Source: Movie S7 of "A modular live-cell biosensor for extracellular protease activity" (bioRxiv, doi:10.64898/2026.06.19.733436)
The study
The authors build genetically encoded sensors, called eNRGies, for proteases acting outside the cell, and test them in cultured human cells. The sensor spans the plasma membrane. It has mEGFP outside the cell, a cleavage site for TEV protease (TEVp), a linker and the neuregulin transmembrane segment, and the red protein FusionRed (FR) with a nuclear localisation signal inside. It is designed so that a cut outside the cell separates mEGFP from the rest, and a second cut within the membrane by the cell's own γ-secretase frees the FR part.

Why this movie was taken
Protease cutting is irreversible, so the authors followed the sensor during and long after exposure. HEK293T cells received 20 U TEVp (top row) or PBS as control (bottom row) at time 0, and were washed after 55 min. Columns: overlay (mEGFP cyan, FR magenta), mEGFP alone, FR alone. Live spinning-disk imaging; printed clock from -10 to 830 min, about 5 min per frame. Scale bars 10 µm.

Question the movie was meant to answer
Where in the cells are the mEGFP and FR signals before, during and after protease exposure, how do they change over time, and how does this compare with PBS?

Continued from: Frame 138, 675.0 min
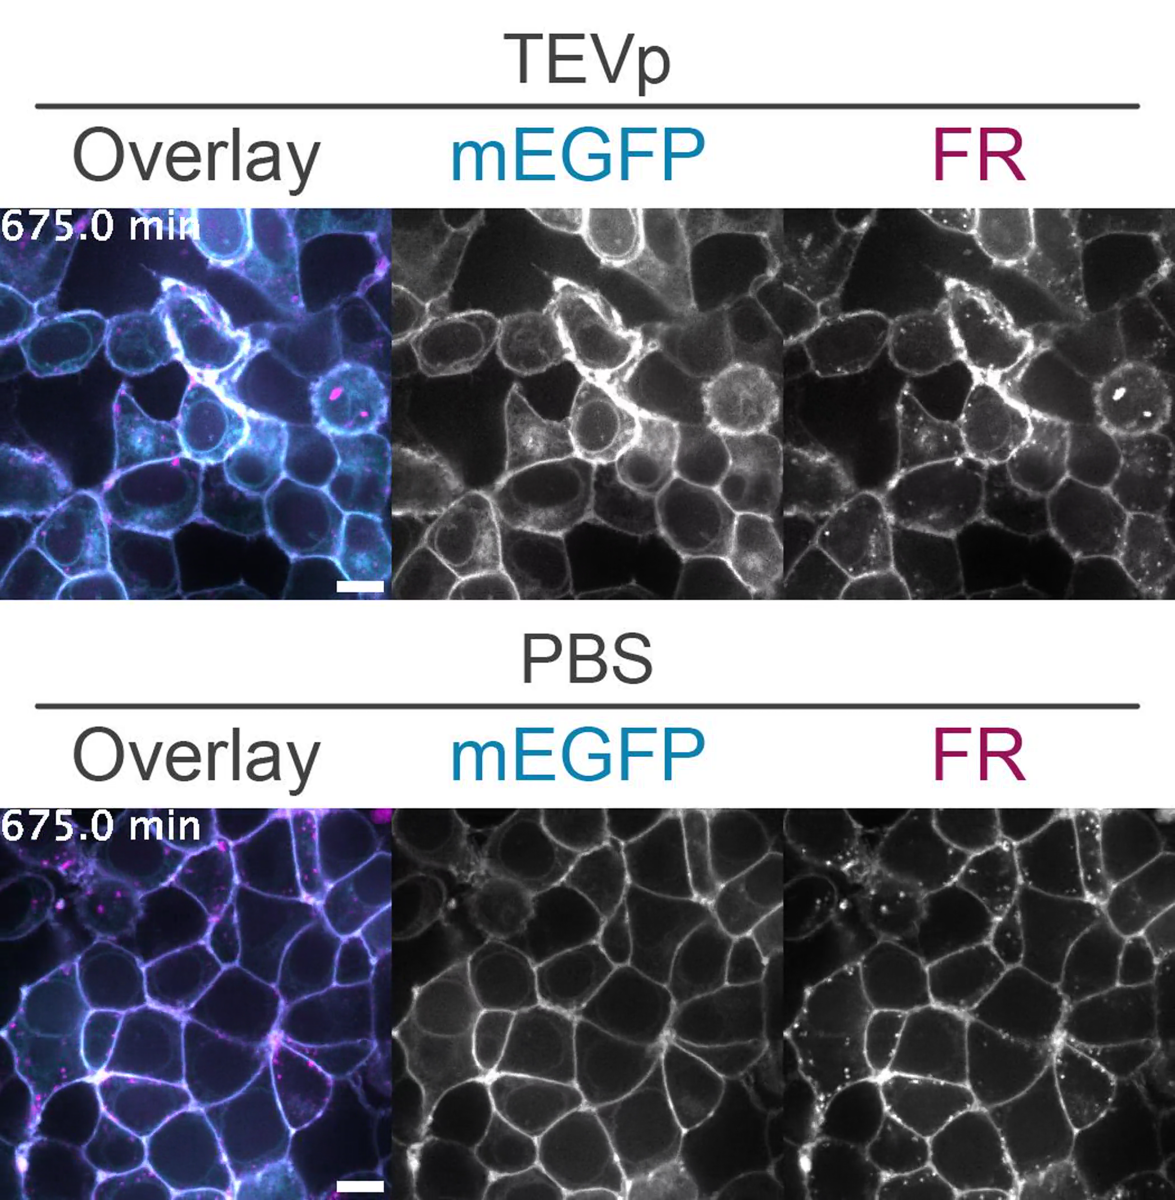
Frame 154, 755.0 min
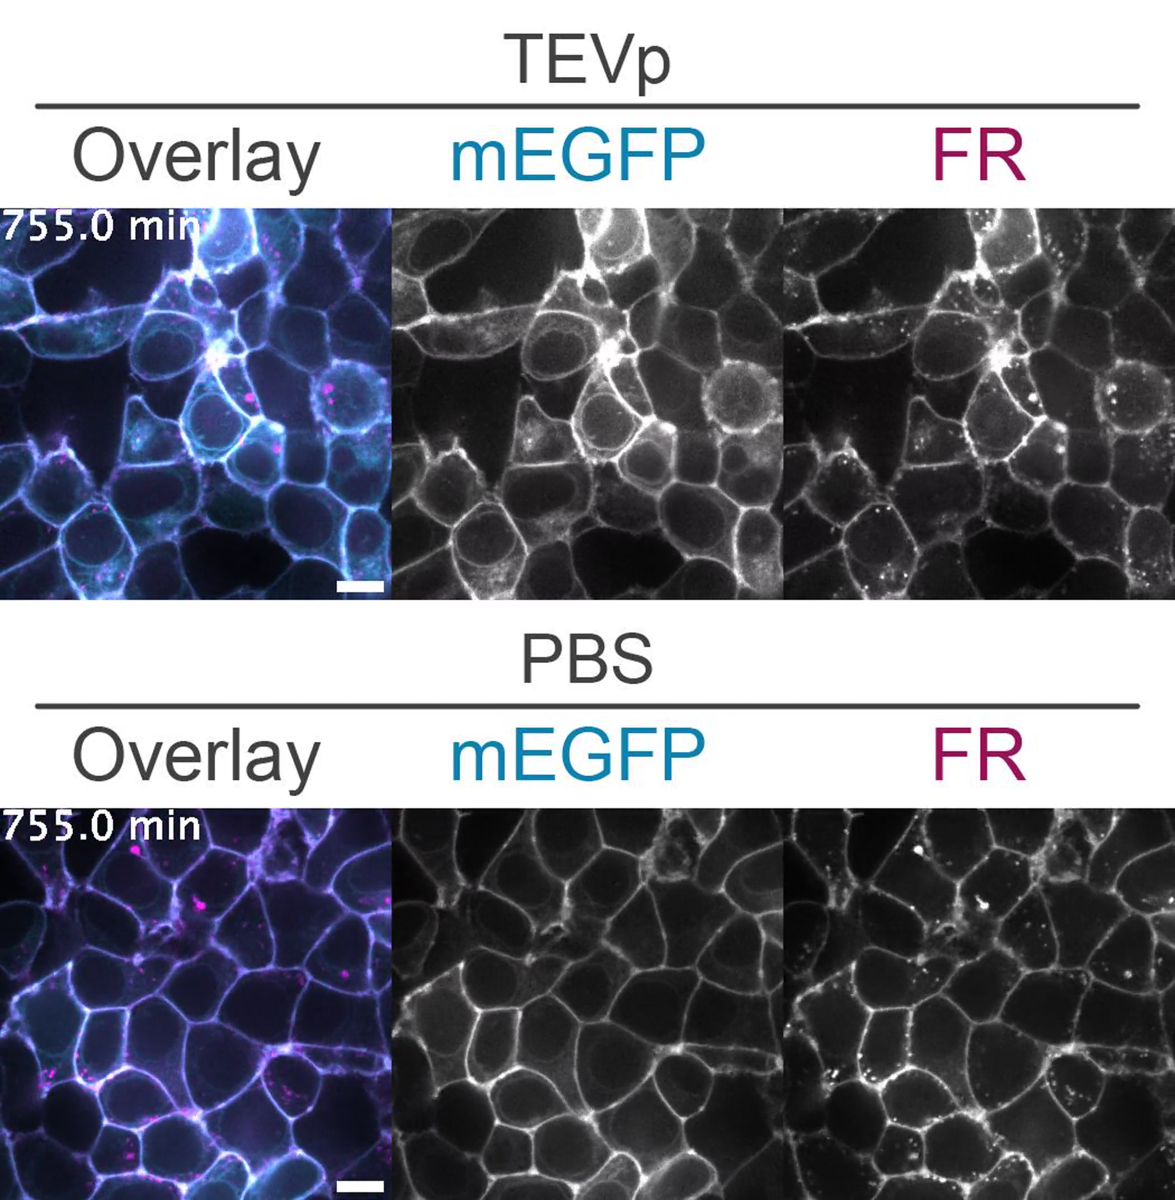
The TEVp cells keep their restored sensor intact while they divide and change neighbours. mEGFP and FR stay together on the borders and nuclei remain FR-poor, even 700 min after washout, so the response has not restarted. The cell at the field edge that was round at 675 min leaves a small round daughter at 680 min, which flattens. The cell whose large nucleus broke down at 620 min spreads and regains an mEGFP nuclear outline, scalloped at about 735–745 min and smoother by 755 min, with little FR inside. Beside it, the brightest central cell narrows from about 715 min, and by 755 min its long outline has given way to a compact, intensely double-marked focus among small membrane loops. It has probably retracted or been squeezed out of the focal plane, bunching its membrane, so such brightness need not mean more delivery.

The round TEVp cell has stayed round for about 155 min without a clear nuclear boundary, strengthening the case for mitotic arrest, although a sick cell is possible. Its large FR bodies come and go between frames, absent at 715 and 730 min, large at 735, absent at 740 and back at 755 min, which suits mobile endolysosomes moving through focus better than nucleoli.

PBS cells rearrange, some with larger FR-rich puncta, but their nuclei stay dark.

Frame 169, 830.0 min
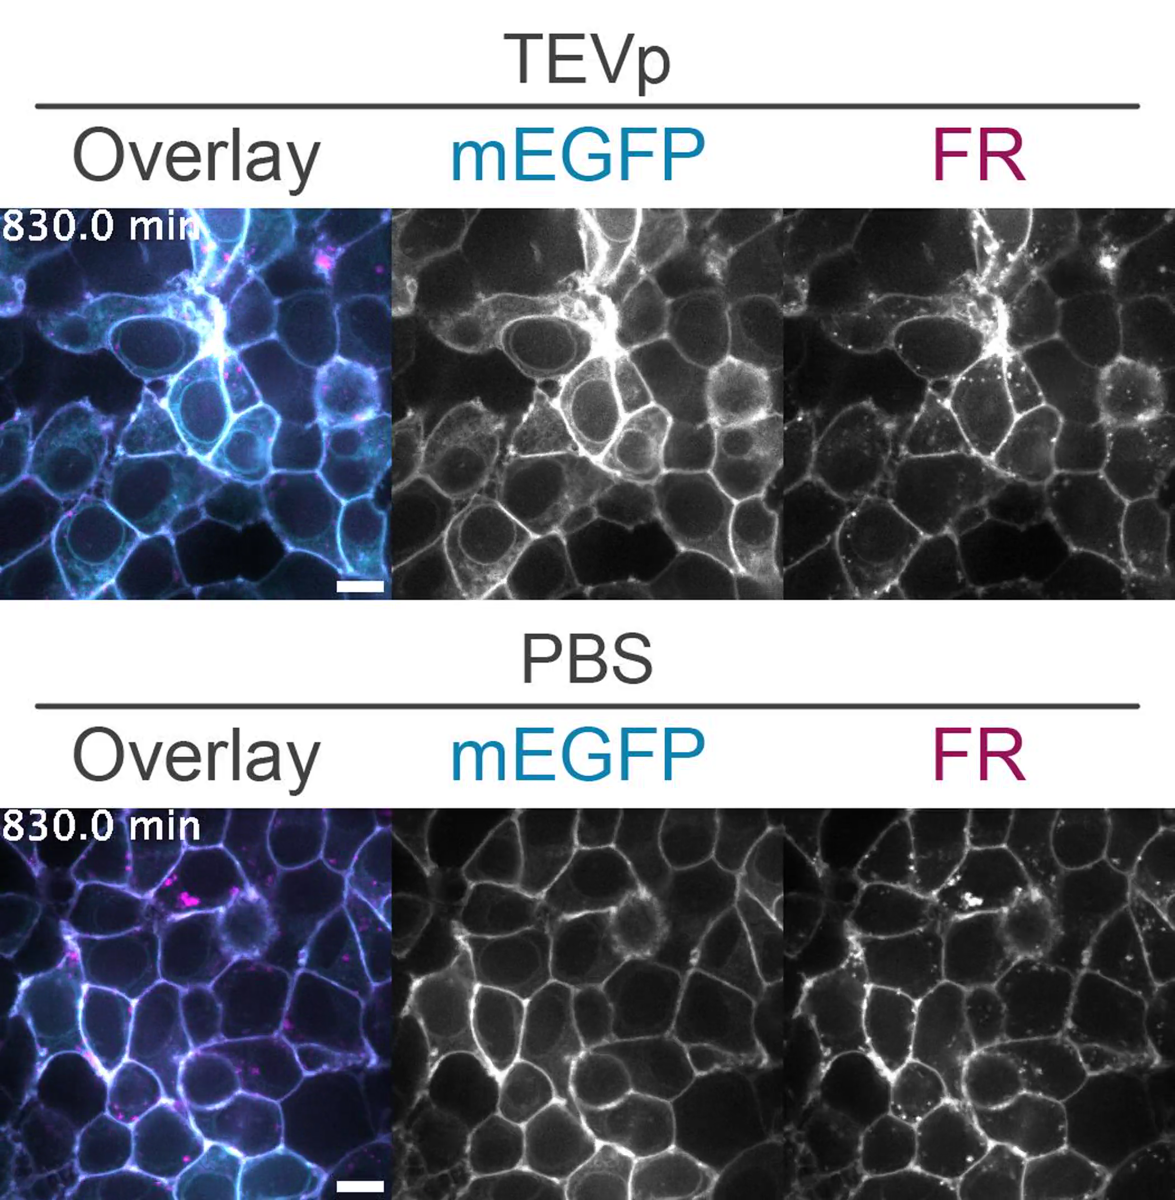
The TEVp cells end the movie with intact sensor restored at their surface and almost no nuclear record of the cut. mEGFP and FR share the borders, while mEGFP in the nuclear envelope and ER-like network suggests supply continues. Haze over one small central nucleus appears in both markers, so it is probably overlying membrane rather than FR import. The response is therefore long-lived but not permanent: each cut is irreversible, yet the cells replace cut sensor and lose released FR through turnover and division.

Central cells keep rearranging. The compact double-marked focus stretches along a contact as the cell above narrows and the one below elongates, consistent with bunched membrane. A cell beside the gap spreads, showing a clearer nuclear outline.

The round TEVp cell remains round after about 230 min, without a clear nuclear boundary. Its large FR bodies keep coming and going, present at 765–780, 800–805 and 815–825 min and reduced to small puncta at 785, 810 and 830 min, again suggesting mobile endolysosomes; arrest and sickness both remain possible.

PBS cells keep doubly marked borders and dark nuclei. A large cell without a nuclear outline rounds by about 785 min, elongates at 805 min and has split in two by 810 min, with FR-poor daughters. Another is round with a fuzzy rim from about 815 min, perhaps entering mitosis.

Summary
HEK293T cells hold intact sensor across the plasma membrane, so mEGFP and FR share the borders and most nuclei are dark (-10 min). TEVp-treated cells shrink briefly at 0 min and recover by 5 min, probably reacting to the added solution. By 5 min FR fills most nuclei, brightest in probable nucleoli, while mEGFP stays out. Cutting, FR release and import are therefore fast. This movie does not test γ-secretase, but in the study's inhibitor movie DAPT or Compound E keeps FR at the borders. Border signal falls steeply by 15 min and is almost gone by 40–55 min, leaving mEGFP in the nuclear envelope and ER-like network, probably out of the protease's reach.

After washout, both markers return together to the borders, first at a few contacts (70–90 min), across the field from about 135 min, then levelling off from about 380–435 min. Nuclear FR fades over hours, probably through turnover and dilution, and drops abruptly in cells that enter mitosis (about 315, 335, 435 and 440 min). By 560 min little remains, and by 830 min almost none. PBS cells move, divide repeatedly (for example at 0, 405, 455, 635 and 810 min) and accumulate FR-rich puncta, but keep doubly marked borders and FR-poor nuclei.

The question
The movie answers this clearly for location and timing. Before exposure, both markers lie on borders with some internal signal (-10 min). During exposure, FR moves to nuclei within 5 min, and border mEGFP and FR are largely lost by 55 min, while internal mEGFP persists. Afterwards, doubly marked borders return as nuclear FR declines (320 min), approaching the starting pattern by 560 and 830 min. PBS cells never show this redistribution.

It answers only partly how much and why. Border signal regains a little over half of what it lost, but this is a display-based estimate in one plane. The strongest nuclei saturate the display, cells move through focus and expression differs between fields. Steady PBS borders argue against strong bleaching, but they are also renewed, so turnover cannot be fully separated from it. One field per condition is shown.

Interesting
1. Mitosis may partly reset the record. Nuclear FR disperses as cells round, and the daughters that can be followed rebuild nuclei with little FR, about half the mother's level in one case. Sharing, degradation or poor re-import could explain this. An undivided nucleus also faded almost to background between 380 and 560 min, so division is not required. I am fairly confident of the loss, less of the cause. Summing FR over mother and both daughters in 3D, with a chromatin marker, would separate them.

2. Internal sensor survives exposure and probably restocks the surface, but new synthesis could do so too. I am confident of the mEGFP pool, unsure of its contribution. Washout with cycloheximide would test the need for synthesis, and brefeldin A the need for secretory export.

3. FR-rich, mEGFP-poor puncta accumulate without TEVp, clearly in PBS by 235 min. They are probably endolysosomes holding internalised sensor: mEGFP would face the acidic, proteolytic lumen while FR still faces the cytosol, and FusionRed is itself relatively acid-tolerant (PMC12322884). They could mimic cutting in whole-cell mEGFP/FR ratios. I am moderately sure. LysoTracker should overlap with them, and bafilomycin should restore mEGFP if acid dims it; a protease-resistant tag would reveal degradation.

